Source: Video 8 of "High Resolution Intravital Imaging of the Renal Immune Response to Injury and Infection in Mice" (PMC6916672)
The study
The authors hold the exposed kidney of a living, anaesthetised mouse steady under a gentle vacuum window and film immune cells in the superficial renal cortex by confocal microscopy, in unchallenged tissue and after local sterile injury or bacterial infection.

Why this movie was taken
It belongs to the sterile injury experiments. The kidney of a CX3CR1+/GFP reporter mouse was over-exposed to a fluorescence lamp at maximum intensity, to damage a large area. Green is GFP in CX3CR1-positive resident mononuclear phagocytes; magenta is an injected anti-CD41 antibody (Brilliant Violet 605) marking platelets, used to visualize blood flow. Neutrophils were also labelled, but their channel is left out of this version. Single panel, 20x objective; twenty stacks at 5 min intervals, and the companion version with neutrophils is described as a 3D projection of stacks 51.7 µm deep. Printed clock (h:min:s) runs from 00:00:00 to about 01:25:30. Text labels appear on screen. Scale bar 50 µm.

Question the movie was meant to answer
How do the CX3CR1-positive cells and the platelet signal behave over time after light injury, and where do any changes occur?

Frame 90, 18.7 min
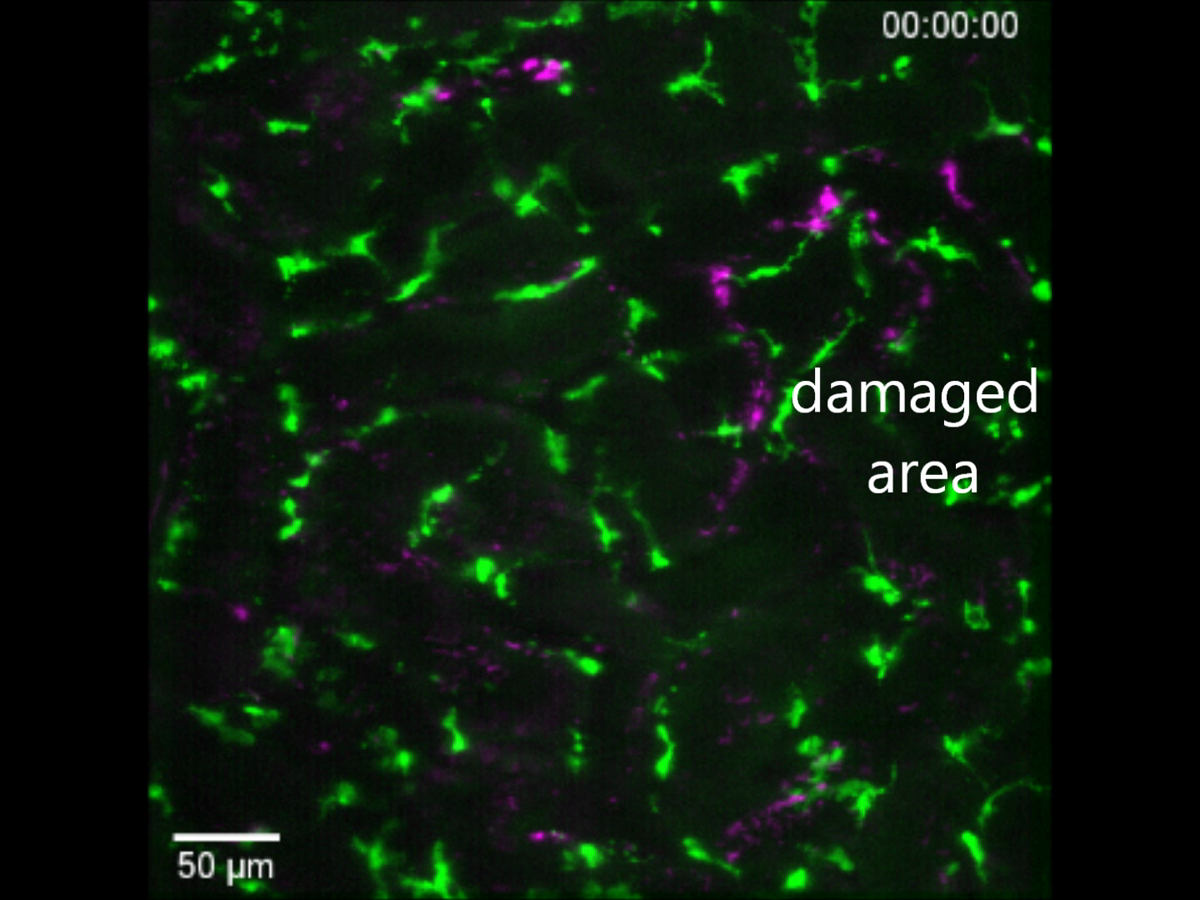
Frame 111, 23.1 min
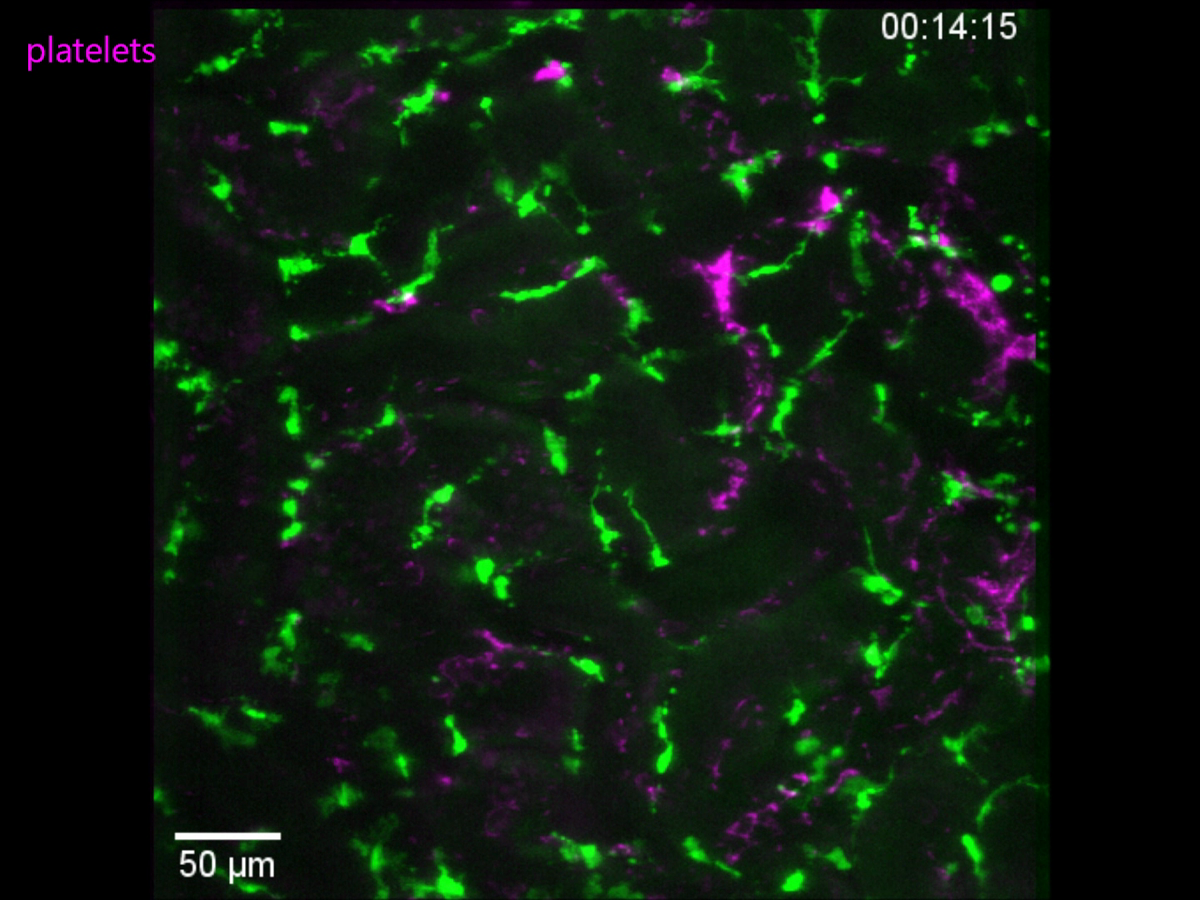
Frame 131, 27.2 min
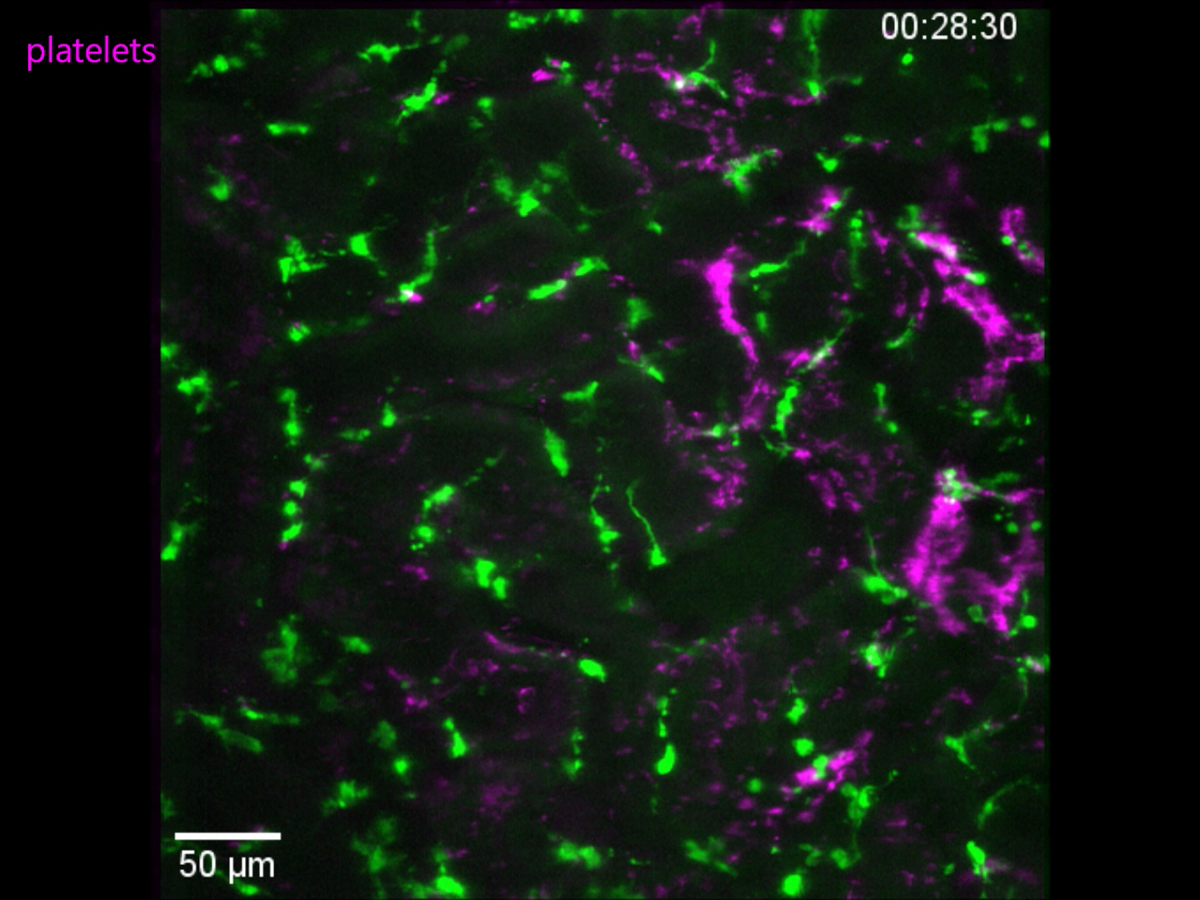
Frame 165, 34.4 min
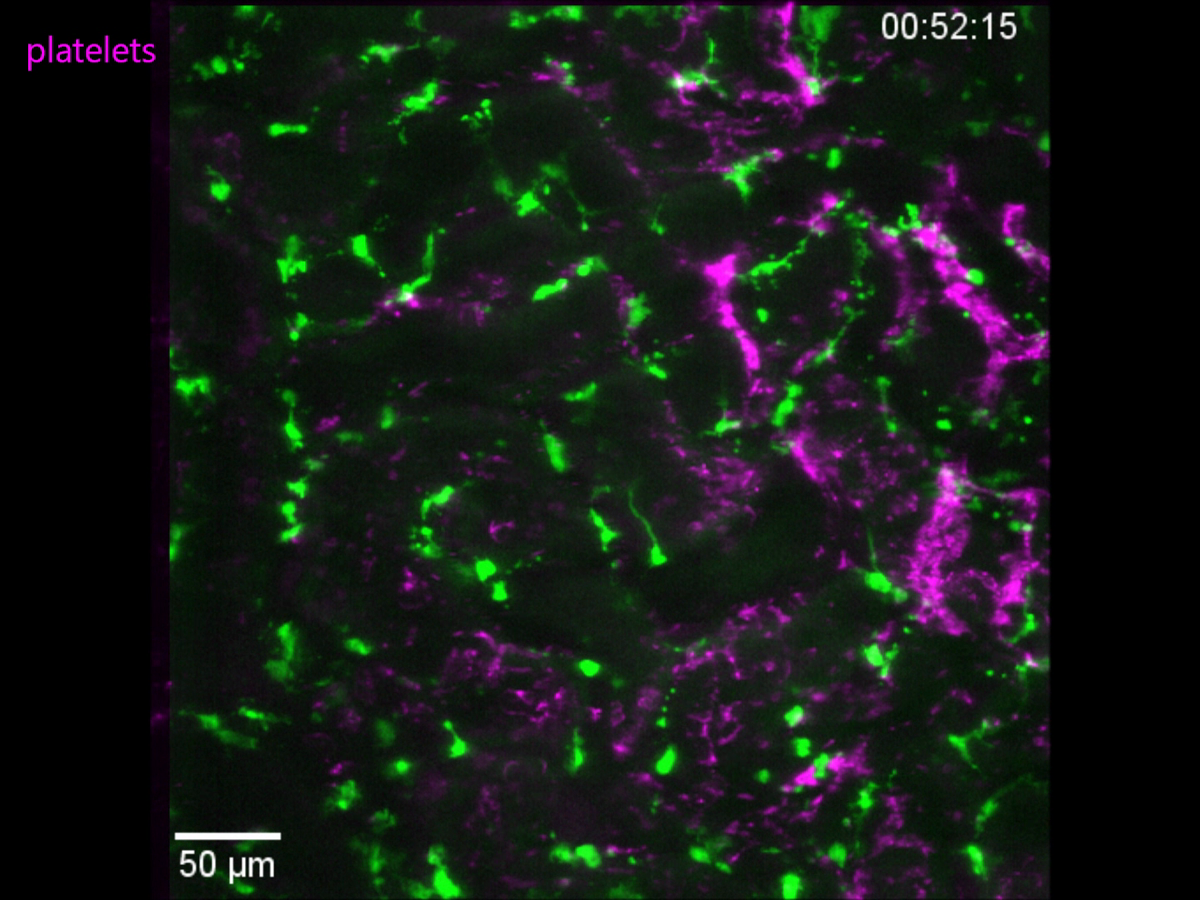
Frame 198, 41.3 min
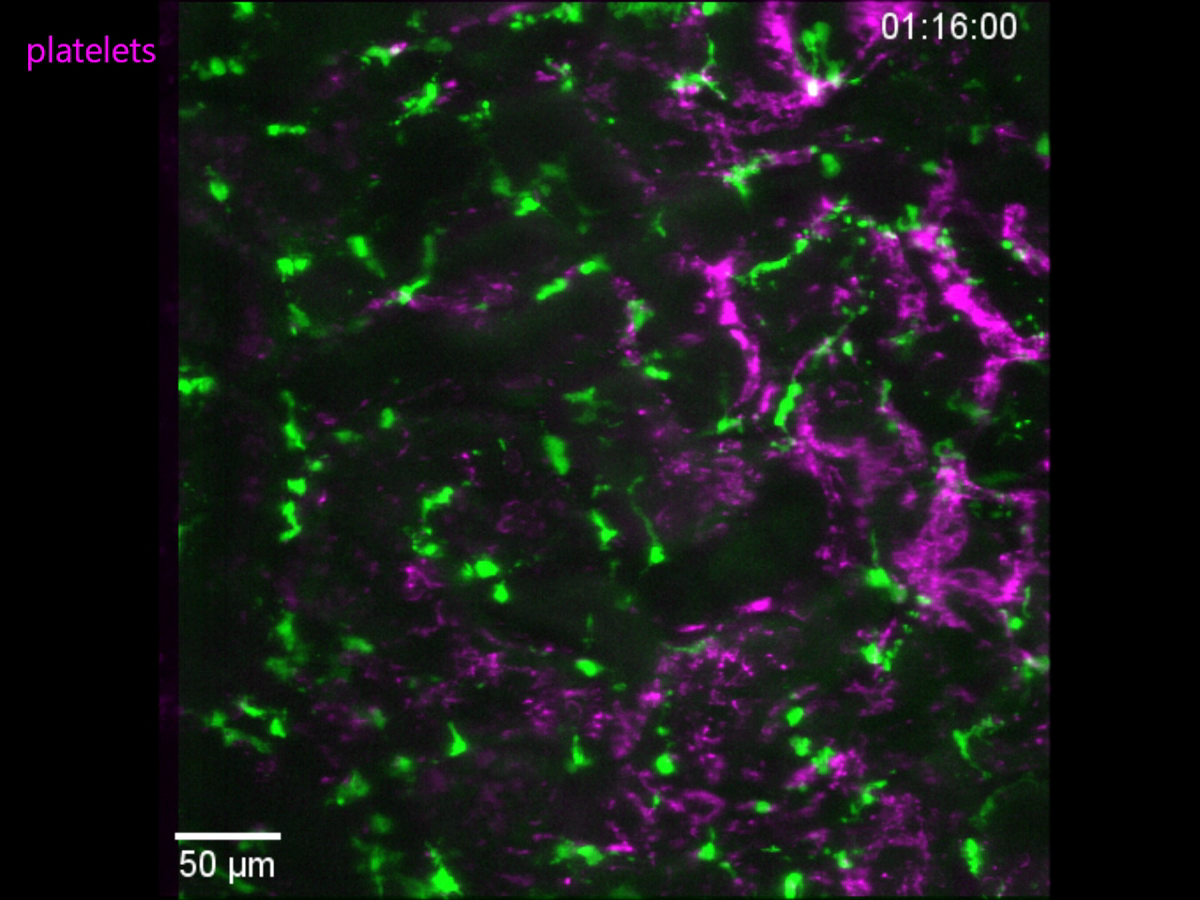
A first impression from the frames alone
A branched resident phagocyte breaks into beads within about 10 minutes, as the first platelet band forms beside it. The cell is branched and continuous at 00:00:00. It begins beading between about 5 and 10 min on the clock, and small round GFP specks multiply near it. Only specks remain later, while most distant phagocytes keep their bodies. The CD41 band is hinted at by about 5 min and obvious by 9:30, so the phagocyte and vessel responses nearly coincide. Known mechanisms such as photo-oxidative membrane damage or apoptotic blebbing could act directly on the cell. Ischaemia behind a clot is less easy to invoke this early. Bright GFP area falls by roughly 40% in the lesion, which suggests that the 'stable network' conclusion holds for position but not for cell integrity. Death is inferred, because there is no death marker.

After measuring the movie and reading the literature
Kidney phagocytes lose shape beside light burn
In one light-burned mouse kidney, a branched immune cell beside the first platelet-filled vessel changed shape between about 5 and 10 minutes and broke up over the next half hour or more, and 5 of 48 tracked cells, all on the injured side, had lost their original form by 76 minutes; whether they died, and why, was not tested.

Death, its cause and tissue depth could not be tested: there is no death marker, raw stack, pre-injury frame or second light-injury movie. What follows is about shape, in one field of one mouse.

The kidney cortex holds a mesh of branched CX3CR1-positive phagocytes that the paper says light injury does not affect. The finding says that one cell, beside the first platelet-filled vessel, broke into beads within ten minutes.

That cell does change early. Compared with its own first image it is the most altered of 48 cells at 4.75 and 9.5 min, similarity falling from 0.88 to 0.65. In the same interval CD41 in the neighbouring vessel goes from 24 to 54. A new GFP mass above the cell adds to the drop.

Whether it is in pieces by then depends on the threshold: five at 100, still one at 60. It is better called constricted, with dim bridges; it separates at every threshold from about 28 min, and its largest piece shrinks strongly by 47 min. Nor do only specks remain: the body keeps 76% of its GFP at 52 min, the lobed mass persists, and nearby specks show no sustained rise. A bright round object there is a separate cell that moves to the platelet band.

In the wider field, 5 of 48 cells have lost their form by 76 min, all on the right; 0 of 19 on the left have. I followed beading by eye clearly in only two, the target and a GFP column nearby; two of the five were not inspected singly. One of five lesion-box cells kept its form. Bright GFP in the lesion zone falls 45% by 52 min, but area at a lower threshold falls only 17% even at 76 min. In the infection movie 0 of 26 cells lose their form in 65 min, with another reporter.

The best reading is local structural damage to a few cells at the burn's edge. Live remodelling could explain the first ten minutes, and a field-wide brightness wobble at 19 min shows that depth matters. Direct light and vascular failure cannot be separated, since exposure preceded frame one; tile-wise, neither CD41 gain nor position across the field predicts GFP loss. No neutrophil sits on the target when it changes.

The paper does not report this; Figure 6B shows it unremarked and Figure S2 is at most compatible. Damage to resident cells in a burn is unsurprising. The use of the result is a caution: stable position is not intact cells at the damaged edge. The searches found no earlier kidney report, in open titles and abstracts only.

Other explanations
1. Live remodelling: the cell retracts and extends a lobed process without dying. About 35% for the first 10 min. For: GFP in the target ROI rises from 180k to 237k at 9.5 min; dim bridges remain. Against: later separation and GFP loss.
2. Depth or tissue displacement. About 20% as the main cause. For: field-wide wobble at 19 min, blurred mass at 19 and 28 min, lesion shift about 4 px, no raw stacks. Against: a 51.7 um projection, rising lesion sharpness, left-side cells keeping their form.
3. Another CX3CR1+ cell or debris overlying the target. About 25% as a contributor. For: one bright round cell relocates to the band; the lobed mass could be another cell. Against: the original body itself changes in place.
4. Clot-driven ischaemia. Possible; coincident in time for 1 cell. Against: no tile relation of CD41 to GFP loss (rho -0.04). Not tested by intervention.
5. Neutrophil attack. Unlikely for the target's onset; possible for the GFP column, where a neutrophil sits from about 14 min.
6. Bleaching, threshold, compression or cross-fade artefact: under 5% for the shape change, but the size of the GFP loss is strongly threshold dependent.

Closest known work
Nearest paper opened: PMC6916672 (source, passages): same recording; says the network is unaffected. New here: at the injured edge, form is not kept in 5 of 48 tracked cells, with one cell timed to 5-10 min beside the first platelet band.
PMC4329193 (opened in passages): CX3CR1-GFP microglia after photothrombosis, followed to 14 days; shape and number near the infarct; not the first minutes or break-up.
PMC5854356 (opened by keyword, no match): GFP microglia and neutrophils after photothrombosis; nothing found on fragmentation.
Abstract only: PMC6513965 (microglial processes move toward photodamage), PMC8298444 (liver electroporation), PMC9334526 (retinal CX3CR1-GFP cells after artery occlusion).
From memory, untested: rapid death of meningeal macrophages after brain compression, and macrophages at laser microlesions. A search for the former did not retrieve it. No report of minute-scale break-up of kidney CX3CR1+ cells beside a light burn appeared in searches 22-24, 29-34 and 38, limited to open titles and abstracts.

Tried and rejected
Tile link between CD41 gain and GFP loss (rho -0.04) or specks (rho -0.00), and between x and GFP loss (rho -0.22, p=0.15): none significant. Strip speck counts as proof of shedding: no sustained rise. Full separation at 9.5 min: fails at threshold 60. Drift and general defocus: measured; not sufficient, though a wobble at 19 min exists. Video 4 as control: too short. Neutrophil as initiator for the target: none seen on it early. A first registration run failed on a software argument and was repeated.

